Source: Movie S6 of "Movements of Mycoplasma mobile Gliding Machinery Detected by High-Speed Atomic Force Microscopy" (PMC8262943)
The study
M. mobile is a flask-shaped bacterium without a cell wall that glides on solid surfaces. Earlier electron microscopy showed an internal structure made of chains of particles, thought to be an ATP-driven motor. The authors scan the upper side of immobilised cells with high-speed atomic force microscopy (HS-AFM).

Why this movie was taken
It belongs to a sodium azide series (0, 15.4, 76.5 and 765 mM); azide inhibits many ATPases. This one is in 76.5 mM. The cell (gli521 P476R mutant, activated for binding) is fixed to glass with poly-L-lysine and glutaraldehyde. There is no fluorescent label: the image is surface height, brighter meaning higher. Single panel, 200 by 200 nm, 100 by 100 pixels, 330 ms per frame, clock printed in seconds (0.00 to 22.77). Cell front towards upper left. Frames were bandpass filtered, drift corrected and averaged over three consecutive frames; black margins are probably from drift correction.

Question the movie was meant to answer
At this azide concentration, do individual particles change position over time, and if so how far, in which direction, and independently of their neighbours or not?

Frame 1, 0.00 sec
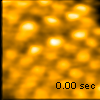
The gliding motor of *M. mobile* lies beneath the membrane as chains of particles. In other work, the particles contain proteins related to F-type ATPase subunits. ATP hydrolysis there is thought to be passed through the membrane to surface proteins, probably via Gli521 as a crank, so that Gli349 "legs" catch, pull and release sialylated sugars on the substrate. The stylus scans the upper side of the cell, so these knobs are most likely internal particles felt through the soft membrane, although surface proteins could contribute.

The lattice is intact in azide. Several particles line up in rows running roughly from the front towards the rear, about 32 nm apart, close to the 31 nm reported for isolated chains (PMC8406192), with neighbouring rows alongside. Some particles stand much higher than others. They may press closer to the membrane or sit in a different conformation; the bandpass filter removes most of the cell's overall curvature, so that explains little. One tall particle towards the front merges with a lower lobe, perhaps a close neighbour.

Azide typically traps F1-type ATPases in an ADP-inhibited state, so a stalled motor should hold its particles in place, while residual activity should shift some independently. In the isolated internal structure, about a third of the ATPase rate survives even 154 mM azide (PMC6935860), so some activity is plausible here. Fixation could also restrain the particles. A single averaged frame shows arrangement, not activity.

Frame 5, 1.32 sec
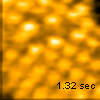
Most of the lattice holds still while a few particles shift locally, so the motor layer is not uniformly frozen at this azide dose. The tall central particle and its neighbour across the rows stay within about 1 nm. Just behind the central one, a low particle becomes rounder and taller, and its peak moves roughly 5–7 nm obliquely, partly rearward and partly across the row. A particle near the cell's edge moves a similar way by about 6 nm, and two tall particles beside it become bridged as their peaks draw 2–4 nm closer.

Because close neighbours stay put, residual drift of the whole cell cannot explain these changes. Some ATPase units may still be turning over, but thermal flexing of the membrane or pushing by the tip remain possible, especially at the edge. The changes build up gradually, yet three-frame averaging would smooth an abrupt step. The lobe beside the tall front particle briefly shows its own peak, supporting a separate neighbour.

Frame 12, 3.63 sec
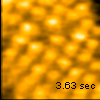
The motor layer still allows large local rearrangements in 76.5 mM azide. The low neighbour of the tall front particle begins as a lobe stretched across the rows, with its peak close to the tall particle. Between 1.65 and 1.98 s the far end overtakes, so the peak shifts about 10 nm within one frame. It then moves further out, to about 13–14 nm by 3.63 s, and grows taller. The tall particle moves only about 3 nm the same way, so their separation widens from roughly 18 to 29 nm, confirming two particles.

The previously steady central particle loses height and shifts about 5 nm, mainly across the rows in the opposite direction. Several particles beside and behind it move 3–6 nm in a similar direction, so part of this could be shared lattice strain or scan distortion. The neighbour's shift is too large and oppositely directed for that. It could reflect residual ATPase turnover moving one unit, but since the lobe already reached towards the new spot, a different part of the unit pressing on the membrane fits at least as well, and tip pushing is possible. The bridged pair at the edge loses height while a shallow dip returns between its peaks, which hints at reversible fluctuation there.

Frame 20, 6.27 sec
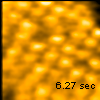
Particles in the motor layer keep shifting locally at this azide dose, by up to about 9 nm, and neighbours do not keep time with each other. The tall front particle moves about 5 nm, partly forward and partly across the rows, mainly before 4.62 s. Its neighbour's peak lingers at the outer position until about 4.95 s, then switches back across the rows within one frame, ending about 8 nm away and lower. Its earlier jump was therefore not a move to a stable new position. The net directions are roughly similar, but the different timing does not suggest one joint movement.

Elsewhere motion also looks largely independent. A central particle regains height within about 2 nm of its place, while those on either side shift roughly 5–6 nm in nearly opposite directions. Further back, one particle flattens and moves about 8 nm forward, deepening the gap behind it.

Two tall particles some 60 nm apart lose height together, mostly between 3.96 and 4.62 s, and their peaks shift forward by about 7–9 nm. Residual ATPase turnover could cause this, but such synchrony also fits membrane flexing or changing tip contact.

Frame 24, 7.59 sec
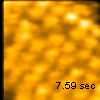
Particles in the motor layer still change one by one in azide, but here they change more in height than in position. The front pair again behaves separately: the tall particle stays within about 2 nm and sinks, while its neighbour's peak moves about 7 nm, partly rearward and partly across the rows, and rises. The neighbour passes through a two-lobed stage around 6.6–6.9 s before the far lobe wins, so its peak may shift because a different part of one unit presses up, not because the whole unit travels.

Near the cell's edge, one particle rises strongly within about 0.7 s and stays high, with only 3–4 nm of shift. Several central particles flatten almost in place, yet one among them moves about 6 nm and two further back hold within 1 nm.

Residual ATPase cycling in some units could tilt or lift them. The shared flattening fits membrane flexing or weaker tip contact better, and averaging blurs any fast steps.

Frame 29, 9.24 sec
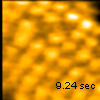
One unit of the motor layer can apparently revisit a similar displaced state in azide. In the front pair, one particle keeps its place within about 2 nm, while the other shifts its peak about 8–9 nm, mainly across the rows. Their separation widens from roughly 24 to 31 nm, as in the earlier 13 nm shift. The old peak fades while a far lobe grows, mostly between 8.25 and 8.91 s, and the new peak then rises. This again suggests that a tilting unit, or another part of it, presses on the membrane.

Two particles further back on the same flank move about 6–7 nm in a similar direction, yet one close to them moves only 2 nm, so coupling is partial. Several flattened central particles rise again with shifts of 1–3 nm, while a few elsewhere sink. Uniform tip contact cannot explain both, but local membrane flexing could. Residual ATPase turnover remains possible, though back-and-forth motion alone does not demonstrate it.

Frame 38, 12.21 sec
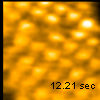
The motor layer now mainly changes how high its particles stand, while most peaks stay within about 1–4 nm over 3 s. In the front pair, the tall member rises strongly until about 10.9 s and then sinks most of the way back. Its partner stays at the outer position, and their separation dips to about 27 nm at 10.2 s, widens to about 35 nm at 11.6 s and ends near 32 nm. The outer position has now lasted about 3.3 s, much like its first visit of about 3 s, so it looks like a state the partner revisits.

Near the edge, one tall particle loses height, mostly in the last 0.3 s. The one beside it stays tall, and the next one behind rises in the last second with about 3–4 nm of shift. Toward the centre of the front half, another particle rises almost in place between about 10.6 and 11.9 s. One central particle flattens and then recovers near its old position, while its neighbour flattens and stays low. The largest shift I can follow, roughly 7 nm across the rows, belongs to a particle that is also fading, so its position is uncertain.

Such opposite height changes among neighbours argue against a uniform change in tip contact. Units tilting or lifting on residual ATPase turnover would fit, but so would local membrane flexing, and most anchor points appear retained.

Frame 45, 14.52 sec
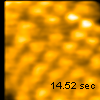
Motor-layer particles still rise, sink and shift separately in 76.5 mM azide. The edge particle that had begun to lose height keeps sinking until about 13.2 s. It then rises above its earlier level by 14.52 s with only about 3–4 nm of displacement, while the tall one beside it barely changes. A unit that recovers near its old place fits tilting or lifting on a retained anchor.

In the front pair, the tall member stays within about 2 nm but sinks. Its partner stretches at 13.20 s into a short ridge along the front-to-rear row axis, with its peak roughly 6 nm nearer the tall one, then becomes compact and taller and moves partly back outward. The pair closes from 32 to about 25 nm and reopens to about 28 nm, and the bridge between them refills, so the outer state is disturbed rather than lost. The next particle shifts about 4 nm across the rows in the opposite direction, which argues against rigid coupling, although it is faint.

Several central and rear particles flatten or elongate together, which looks more like membrane flexing. Residual ATPase turnover could drive the individual changes, but tip pushing or thermal motion is not excluded.

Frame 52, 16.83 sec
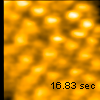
Motor-layer particles in azide change height one by one, but some now move along their rows together. In the front pair it is the tall member, which had kept its place so far, that makes the excursion. It flattens until about 16.2 s, then its peak re-forms by 16.50 s, about 9 nm away, mainly across the rows and away from its partner. The partner shifts only about 3 nm, so the pair opens from 28 to about 37 nm. Loss of one peak before another grows suggests tilting, or a different part pressing up, rather than travel of a whole unit.

In the central row, one low particle becomes one of the tallest, and it and the next two behind it all shift rearward by about 5–7 nm. In the row alongside, three consecutive particles shift forward by about 4–6 nm. Particles at the same scan height move in opposite senses, so simple scan distortion is unlikely. Chains flexing or sliding past each other would fit, probably through links along each chain.

Many particles flatten, then rise together after about 15.8 s, suggesting membrane flexing or changing tip contact. Yet one edge particle stays tall throughout and others fade, so some local change remains, compatible with residual ATPase turnover but not proof of it.

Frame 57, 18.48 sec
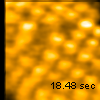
Motor-layer particles still change height separately in 76.5 mM azide, and the front pair's wide excursion proves temporary. The tall member rises steadily until about 18.15 s, regaining its full height, while its peak moves about 6 nm across the rows back towards its partner. The partner fades, and its peak first approaches and then backs away, so the pair closes from 37 to about 29 nm by 17.5–17.8 s and then reopens to about 32 nm. The filled bridge and exchange of height could mean two coupled units tilting, or membrane bending over both.

Ahead of the centre, an indistinct particle rises from about 17.8 s while several neighbours sink. One edge particle stays tall, its forward neighbour fades and its rearward one rises.

The three consecutive particles of one row that had just shifted forward now move 6–7 nm rearward together, while members of the row beside them move less, or slightly forward. A row returning as a group suggests coupling along a chain, or strain that follows it, more than independent steps; scan distortion is less likely, because a particle at the same scan height hardly moves. Residual ATPase turnover is possible, but not shown.

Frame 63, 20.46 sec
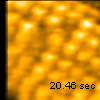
Individual particles in the motor layer still rise and sink separately in 76.5 mM azide, and the front pair loses its clear two-peak form. The tall member stays within about 2 nm. Its partner is briefly distinct around 18.8 s, then flattens into a ridge while a small lobe grows against the tall particle by 20.13 s. Their separation can no longer be measured. Because the partner sinks without a lasting height change in the tall one, the exchange of height I noted before looks less like coupling.

In the front half, one particle rises markedly by about 19.5 s and shifts gradually by about 6 nm, mostly rearward. Neighbours shift 2–5 nm the same way, so part of this is probably lattice strain or imperfect drift correction. The particle inward of the tall edge one also rises, moving only about 3 nm, while a central particle flattens nearly in place from about 19.1 s.

These opposite, local height changes fit units tilting on residual ATPase turnover, but membrane flexing or tip pushing could also produce them.

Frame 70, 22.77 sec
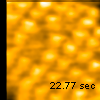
Motor-layer particles keep changing individually in 76.5 mM azide to the end of the recording. In the rear half, one particle rises steadily until about 22.1 s, then sinks almost to its starting height, its peak staying within about 2 nm. The unit just behind it fades near 21.1 s, re-forms about 7 nm away, partly rearward and partly across the rows, and is still rising as the first one sinks. Another particle further inward barely moves, so a shared shift cannot explain this.

The front pair separates again, with peaks about 33 nm apart, so its loss of two-peak form was temporary. The tall member moves about 5 nm, but others nearby shift 3–4 nm, so part may be residual drift.

Over the movie, the lattice persists while particles make reversible, partly independent excursions, mostly below 10 nm and without one common direction. Incomplete ATPase inhibition could drive them, but membrane flexing or tip forces could too; only comparison with the other azide doses can separate these.

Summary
*M. mobile* is thought to glide using chains of ATPase-related particles beneath its membrane. In the current model, ATP hydrolysis there drives surface leg proteins, probably through Gli521. HS-AFM probably feels the particles through the membrane as height.

In 76.5 mM azide the lattice persisted, with about 32 nm between particles along rows, while units rose, sank and shifted. Early on, the lower member of the front pair switched its peak about 10 nm across the rows within one frame (1.65–1.98 s), 13–14 nm in all by 3.63 s. It later went back and forth between this outer position and one nearer its tall partner. The tall partner held its place until about 15 s, then faded and re-formed about 9 nm away, so the pair opened to about 37 nm at 16.83 s. It closed to 29 nm by 17.8 s and was about 32 nm apart at 22.77 s. The central particle ended about 8 nm from its start, so not every shift reversed. One edge particle rose from about 4 s and stayed tall until about 20.5 s; the one in front of it rose after 6.27 s but sank and recovered more than once.

Incomplete ATPase inhibition could drive these changes: in the isolated structure about a third of the ATPase rate survives 154 mM azide (PMC6935860). Membrane flexing and tip forces could too.

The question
Partly answered. Particles do change position: over 3 s a peak typically shifts about 3 nm (median), about 5% shift more than 8 nm, and the largest clear shift was 13–14 nm. In the 765 mM movie of the series the 3 s median is about 2 nm, so shifts of 2–3 nm are close to what remains under the strongest inhibition. The 15.4 mM movie also gives about 2 nm and the azide-free one about 3.5 nm, so these single cells do not form a smooth dose series. I saw no common direction: moves above 6 nm in 1 s ran somewhat more often across the rows than along them, equally to both sides.

Motion was partly independent. Height changes of neighbours were uncorrelated, and close neighbours stayed put or moved oppositely (1.32 and 22.77 s). Neighbours in the same row, however, tended to move along it together (16.83 and 18.48 s). Some shifts are one peak fading while another grows, so whole units may not travel. Three-frame averaging hides fast steps.

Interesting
First, the lower member of the front pair switches between two positions, lying outer from about 2 to 5 s and from 9 to 20 s, apart from a brief inward shift near 13 s, and nearer its partner otherwise. Several switches take only one or two frames and pass through a two-lobed stage. One unit may tilt between two contact points. I am fairly sure of the pattern, less of the cause. Unaveraged, faster scans at several tip forces, with and without ATP depletion, would test it.

Second, movements along the row correlate between row neighbours (mean r about 0.33, outside the range of time-shifted controls), more weakly between particles in adjacent rows (0.12), and hardly at all in the 765 mM movie (0.07). This could mean mechanical coupling along a chain that needs activity, or a softer cell. My confidence is moderate for the pattern and low for the dose effect, with one cell each. More cells per dose would test it.

Third, a tall particle beside the central one sinks by 12.21 s, briefly recovers part of its height around 13.5 s, and then stays low from about 15 s to the end. Its unit may have entered a long-lived state, perhaps ADP-inhibited, or sunk away from the membrane. The height loss is fairly certain, its cause unknown. Longer recordings with azide washout could show whether it recovers.

